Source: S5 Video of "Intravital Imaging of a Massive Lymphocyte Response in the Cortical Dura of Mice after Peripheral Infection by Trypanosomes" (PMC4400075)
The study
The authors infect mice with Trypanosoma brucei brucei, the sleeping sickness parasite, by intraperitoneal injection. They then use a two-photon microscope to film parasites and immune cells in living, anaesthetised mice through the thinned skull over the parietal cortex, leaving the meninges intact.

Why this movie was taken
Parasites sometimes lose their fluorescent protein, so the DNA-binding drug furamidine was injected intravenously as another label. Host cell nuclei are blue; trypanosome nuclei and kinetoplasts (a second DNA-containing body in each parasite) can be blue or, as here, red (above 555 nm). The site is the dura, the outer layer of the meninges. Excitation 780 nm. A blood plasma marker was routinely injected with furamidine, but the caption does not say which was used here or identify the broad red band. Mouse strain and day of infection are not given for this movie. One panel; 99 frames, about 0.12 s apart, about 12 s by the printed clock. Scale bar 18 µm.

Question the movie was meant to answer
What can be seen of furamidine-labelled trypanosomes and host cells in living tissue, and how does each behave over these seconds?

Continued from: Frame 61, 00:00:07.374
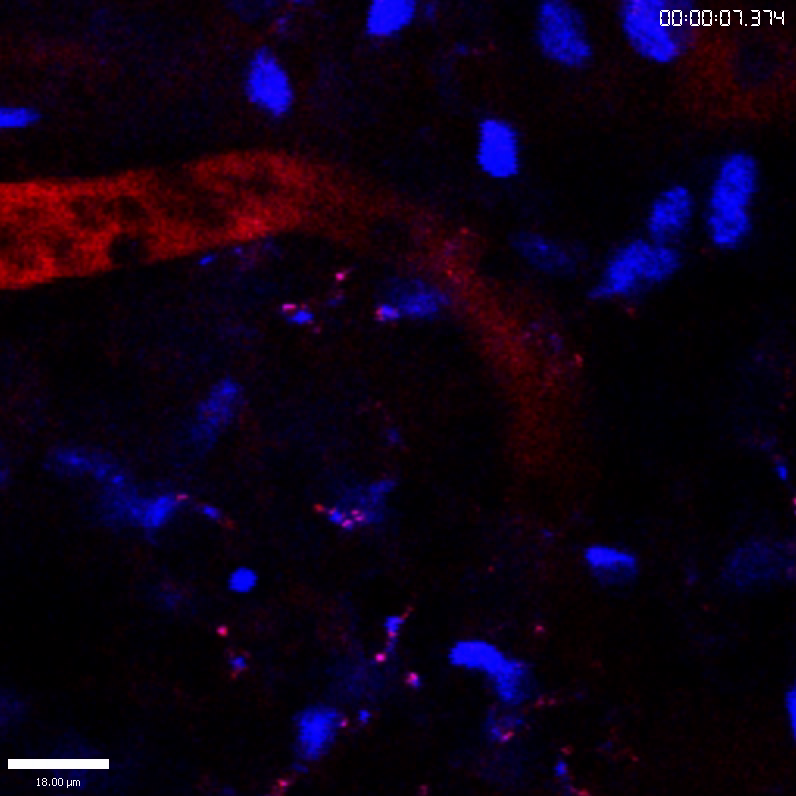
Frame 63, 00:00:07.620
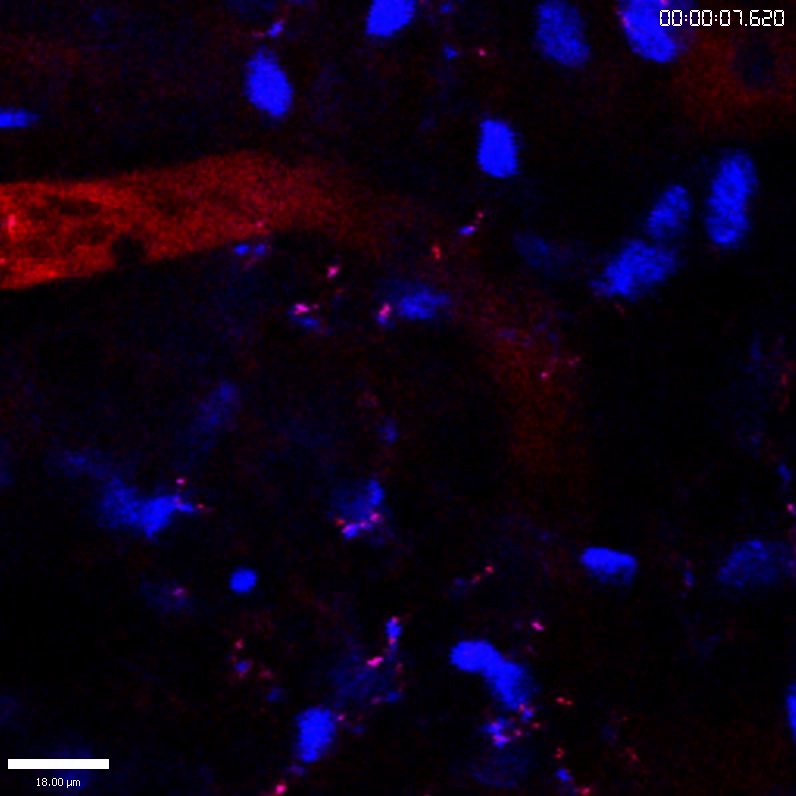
Obstacles seem to bend a swimming trypanosome as its body catches up with its front. The three-body parasite reaches the edge of the irregular host nucleus, where its leading punctum deflects sideways by about 3 µm while its rear advances almost 6 µm in 0.25 s. The span between its outer puncta falls from about 10 to 6 µm and its body becomes elbowed. It compressed in the same way near the small round nucleus, which supports shuttling between two obstacles, though tilting would also shorten it.

At the vessel's inner edge, a short-wavelength body slides about 6 µm along the wall toward the bend in two even steps, roughly 25 µm/s. It stays just outside the dye, so this parasite may be using the wall as a track rather than riding the flow.

Inside the bend, the punctum I called almost fixed shifts about 2 µm, so any tether there is loose. The wall gap still holds. The vessel's curved limb and some host nuclei dim together, suggesting a slight focal shift that could explain several newly visible puncta.

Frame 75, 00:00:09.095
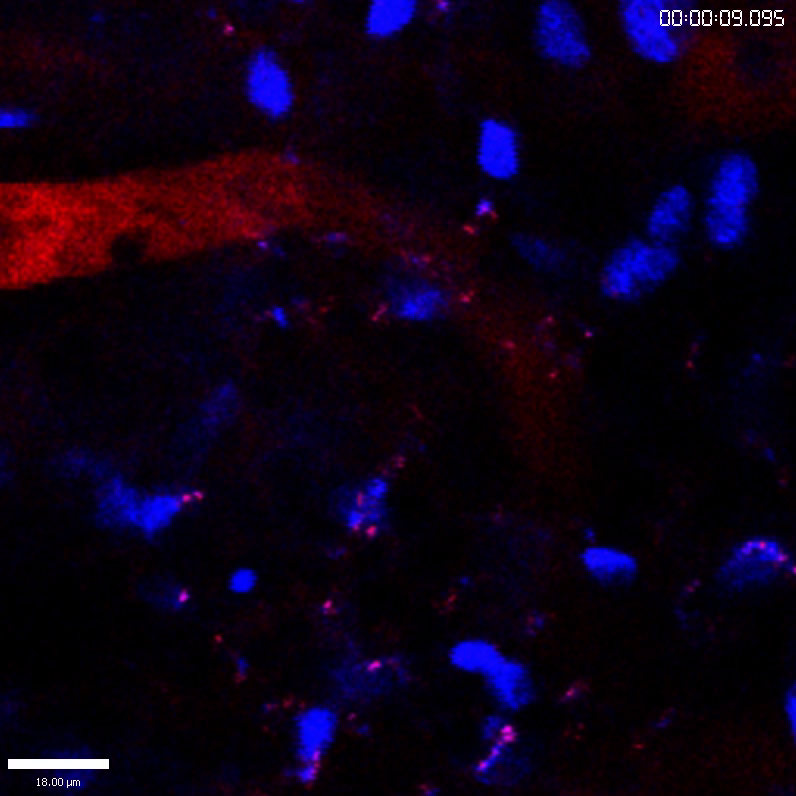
Trypanosomes are stalling against host cells while still beating. The three-body parasite stays at the edge of the irregular host nucleus throughout these 1.5 s, its visible bodies turning from steep to level and folding from a span of about 5.5 µm to a tight cluster. It makes no return run, so the regular shuttling I proposed is not supported here. It may be wedged or attached.

Above the vessel, a short-wavelength body advances about 5 µm toward an oval host nucleus by roughly 8.1 s, then lingers beside it. From about 8.4 s, puncta line the rim of another nucleus, finally forming an arc, as if a parasite were bending around that cell.

Several puncta linger near the vessel's faint limb, whereas paired signals over its bright plasma at 8.60 s are gone by 8.85 s. This probably separates parasites outside or attached to the wall from circulating ones. The round wall gap remains while blood-cell gaps change, still consistent with adhesion.

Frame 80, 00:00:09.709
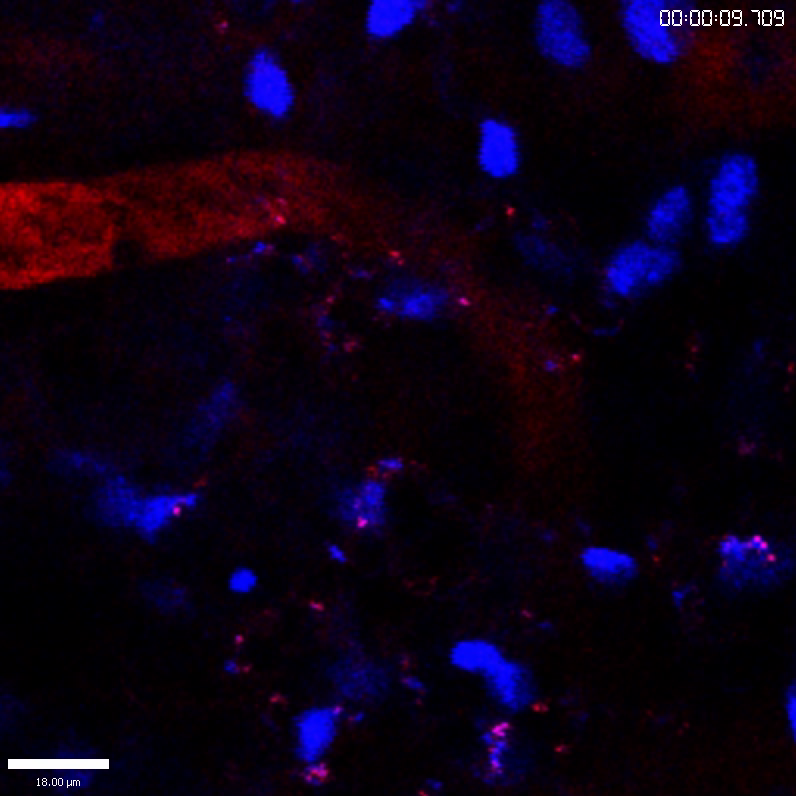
Stalling against a host cell does not stop a trypanosome's motor. The three-body parasite at the tip of the irregular host nucleus unfolds from a tight, level cluster to a steep span of about 6.5 µm, mostly between 9.34 and 9.59 s. Its short-wavelength body shows again between the outer puncta, one of which now overlies the nucleus. The parasite is probably bending over or under that host cell while a contact holds it, though tilting back into the plane would look similar.

At the vessel's inner edge, a punctum works about 6 µm along the wall away from the bend, roughly 10 µm/s, ending some 6 µm from a short-wavelength body. Opposite travel along this wall was seen earlier, so flow is not setting the direction.

Puncta over the plasma near the bend persist from 9.46 s, unlike the single-frame flashes, suggesting a parasite on or outside the wall. The round wall gap still holds.

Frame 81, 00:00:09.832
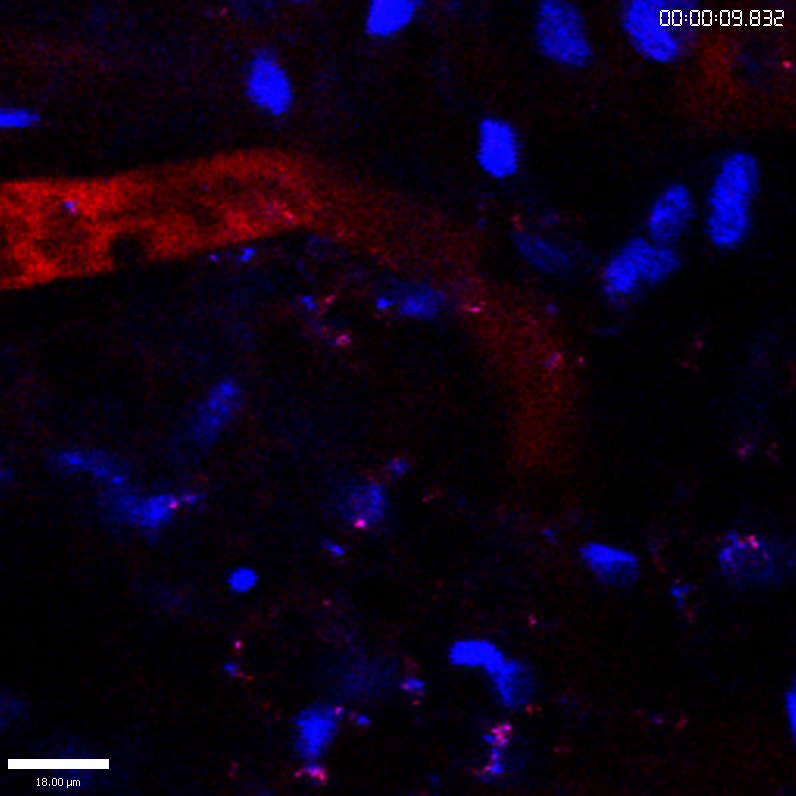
A trypanosome is travelling as a unit along the outside of the vessel. At the inner edge, the punctum I tracked earlier and its brighter short-wavelength partner both move about 2.5 µm away from the bend in 0.12 s (roughly 20 µm/s), keeping about 6 µm apart. That supports one parasite rather than two, and its alignment with the wall fits guidance along it, though a single step cannot distinguish a run from a beat.

Over the plasma upstream, a short-wavelength body with a long-wavelength shoulder appears as the blood-cell gaps rearrange, probably another circulating parasite. The signal near the bend persists and the round wall gap holds.

The three-body parasite keeps its position at the host nucleus while its outermost punctum fades. Several host nuclei brighten or dim in place, so a slight focal shift could explain that. Bright specks in the oval nucleus below the vessel are probably AT-rich chromocentres, typical of mouse nuclei, rather than parasites.

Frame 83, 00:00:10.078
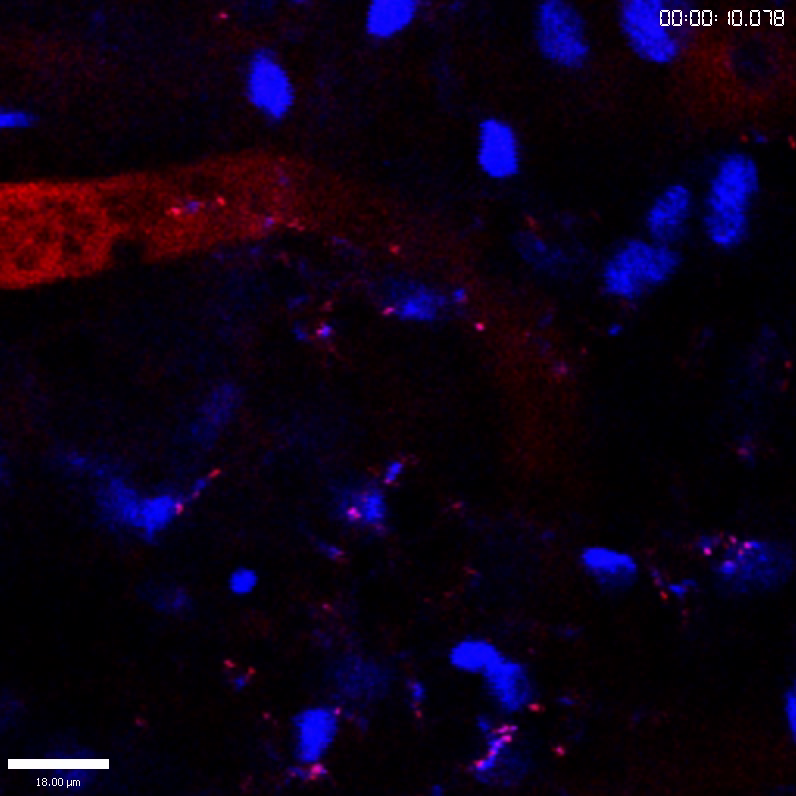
A trypanosome is probably being carried through the dural vessel toward the bend. A long-/short-wavelength pair appears over the plasma at 9.95 s. By 10.08 s, a long–short–long row about 9 µm long lies roughly 28 µm farther toward the bend. If this is one parasite, it moves at over 200 µm/s, far above swimming speed and like the detached cell earlier, so blood flow would be driving it. A second parasite arriving could look the same. The round wall gap still holds.

At the irregular host nucleus, the three-body parasite's outer punctum returns and its bodies straighten into a line nearly 9 µm long, while its inner punctum shifts only about 1 µm. This favours pivoting and unbending at a contact.

The pair outside the vessel's inner edge stops at 9.95 s, then fades in place, so the travel I inferred from one step was not sustained; it probably tilted or left the plane.

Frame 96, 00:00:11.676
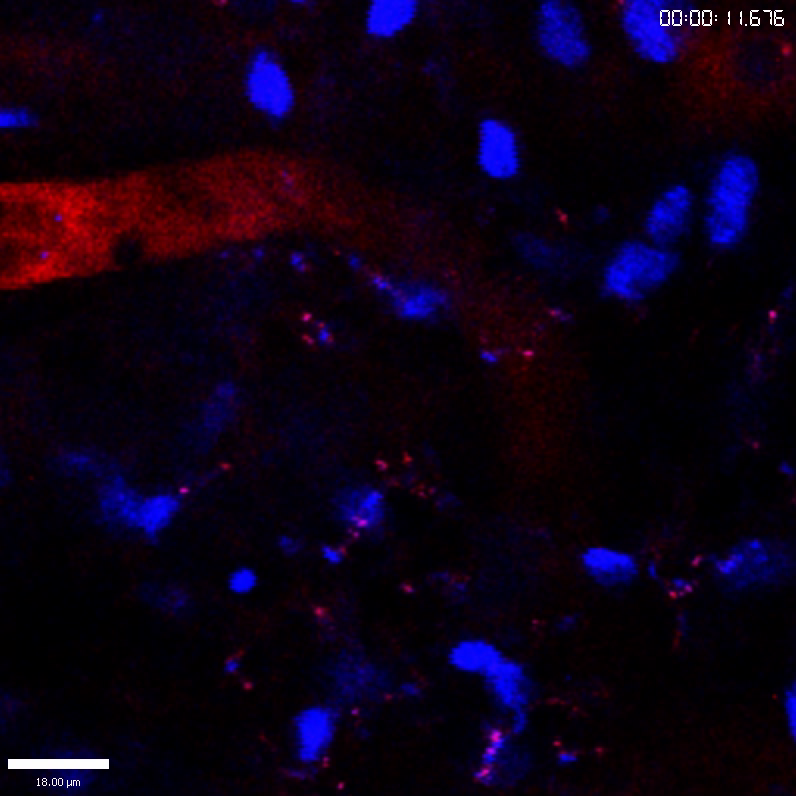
Contact with a host cell holds a trypanosome only temporarily. The three-body parasite leaves the tip of the irregular host nucleus: its inner punctum withdraws about 5.5 µm in 0.74 s (roughly 7 µm/s), pauses until about 11.2 s, then returns about 3 µm. The outer punctum moves less, so the parasite shortens from about 9 to below 7 µm before stretching again, as expected of a body bending or tilting as it reverses. My suggestion that it was wedged or attached therefore fits only the stall; back-and-forth movement resumes, though over a shorter track.

Along the vessel's inner edge, short-wavelength bodies reappear just outside the plasma, supporting the idea that the earlier pair had left the plane. Inside the column, the long row is gone by 10.32 s, and a tight cluster near the bend at 11.18 s is gone by 11.43 s, suggesting circulating parasites passing through. The round wall gap holds, and most puncta over the large rimmed nucleus disperse, again favouring mobile parasites over host vesicles.

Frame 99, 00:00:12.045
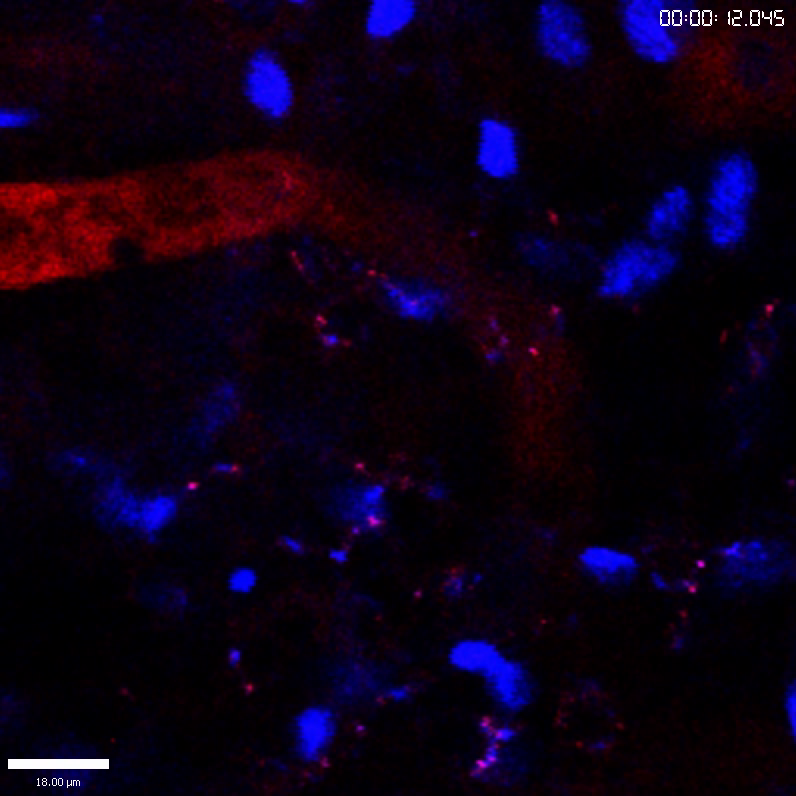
Trypanosomes keep folding and unfolding around points that barely move. In the three-spotted group inside the vessel bend, the short-wavelength body shifts less than 2 µm while the lower punctum sweeps steadily past it to its far side, about 7 µm in 0.37 s (roughly 19 µm/s). The outer puncta separate from about 4 to 6.5 µm, as expected of a looped parasite opening, though overlapping parasites could contribute.

The three-body parasite barely moves until 11.92 s, then both its ends shift about 2 µm away from the irregular host nucleus in one step, perhaps starting another retreat. Beyond the lobed nucleus, faint puncta form a ring about 12 µm across in the last frame, possibly around a cell whose nucleus is out of plane.

Labelled bodies again flash over the plasma for single frames. The round wall gap has held for 12 s, so it is probably an adherent cell. No parasite can be seen crossing the vessel wall here.

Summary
The infected dura contains two populations that separate by motion. Host nuclei hold their places for all 12 s, while trypanosomes, seen only by their furamidine-labelled bodies, turn, fold and slide between them, as expected of beating flagella among obstacles. Travel appears from the start: one three-body parasite glides about 6 µm to the irregular host nucleus by 0.9 s, and another by the central nucleus runs about 10 µm and comes partly back by 2.6 s. The three-body parasite then pivoted about 110° by 3.8 s, advanced toward the small round nucleus, stayed compressed there until about 5.5 s, and went back and forth without changing the order of its bodies. It stalled at the irregular nucleus from 7.6 s and withdrew between about 10 and 11 s. Other parasites moved along the outside of the vessel.

Within the plasma-filled vessel, blood-cell gaps changed in nearly every frame and labelled bodies flashed past, probably circulating parasites. One wall gap never moved, a second crept along the wall from about 3 s until it left after 6.4 s, and a third crept past at 0.6–1.4 s with labelled bodies on its leading edge. I saw no parasite cross the wall.

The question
Partly answered. Furamidine shows host nuclei and labelled trypanosome bodies together, and their behaviour differs clearly: compare 0, 3.81, 6.76, 9.71 and 12.05 s, where the large nuclei coincide and the small bodies rearrange. The runs at 0–0.9, 1.2–2.6 and 6.8–7.4 s show self-propulsion; at 4.5–4.9 s neighbours even move in opposite directions.

Less is settled about individuals. Flagella and cell outlines are unlabelled, parasites overlap and leave the single optical plane, and nucleus cannot be told securely from kinetoplast. Host cell types are unidentified, host cytoplasm could be moving unseen, and most circulating parasites rest on brief flashes (4.7, 6.6 and 10.0–10.1 s).

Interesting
Single parasites seem to carry both short- and long-wavelength bodies, in the order long–short–long over about 9 µm, both in the shuttling parasite (3.81, 6.76 s) and in another above the vessel (about 7.9 s). Earlier work found only nucleus and kinetoplast labelled 25 min after injection (PMC3749981), so the third body could be an acidic organelle, where related diamidines probably concentrate (PMC3957857), or a second parasite. I am fairly confident of the order, not the identities. Spectral imaging with kinetoplast and acidocalcisome markers would test it.

The three-body parasite reverses without turning round: its short-wavelength body stays nearer the same punctum in both directions. This could help it escape dead ends, and trypanosomes swim backwards in narrow pillar arrays and collagen networks (PMC3499580). Reversal is likely; its cause here, a reversed flagellar beat or an elastic rebound, is a guess. Fast volumetric imaging of a labelled flagellum, with collagen second-harmonic signal, could decide.

One round gap about 6–7 µm across holds to the vessel wall throughout while flow continues. Similar gaps in another movie of this study are captioned as arrested leukocytes, but this one shows no labelled nucleus, so a trapped red cell or an out-of-plane nucleus remains possible. The creeping cell with labelled bodies raises a further possibility, a trypanosome stuck to a rolling leukocyte. Leukocyte reporters, z-stacks and adhesion-blocking antibodies would distinguish these.

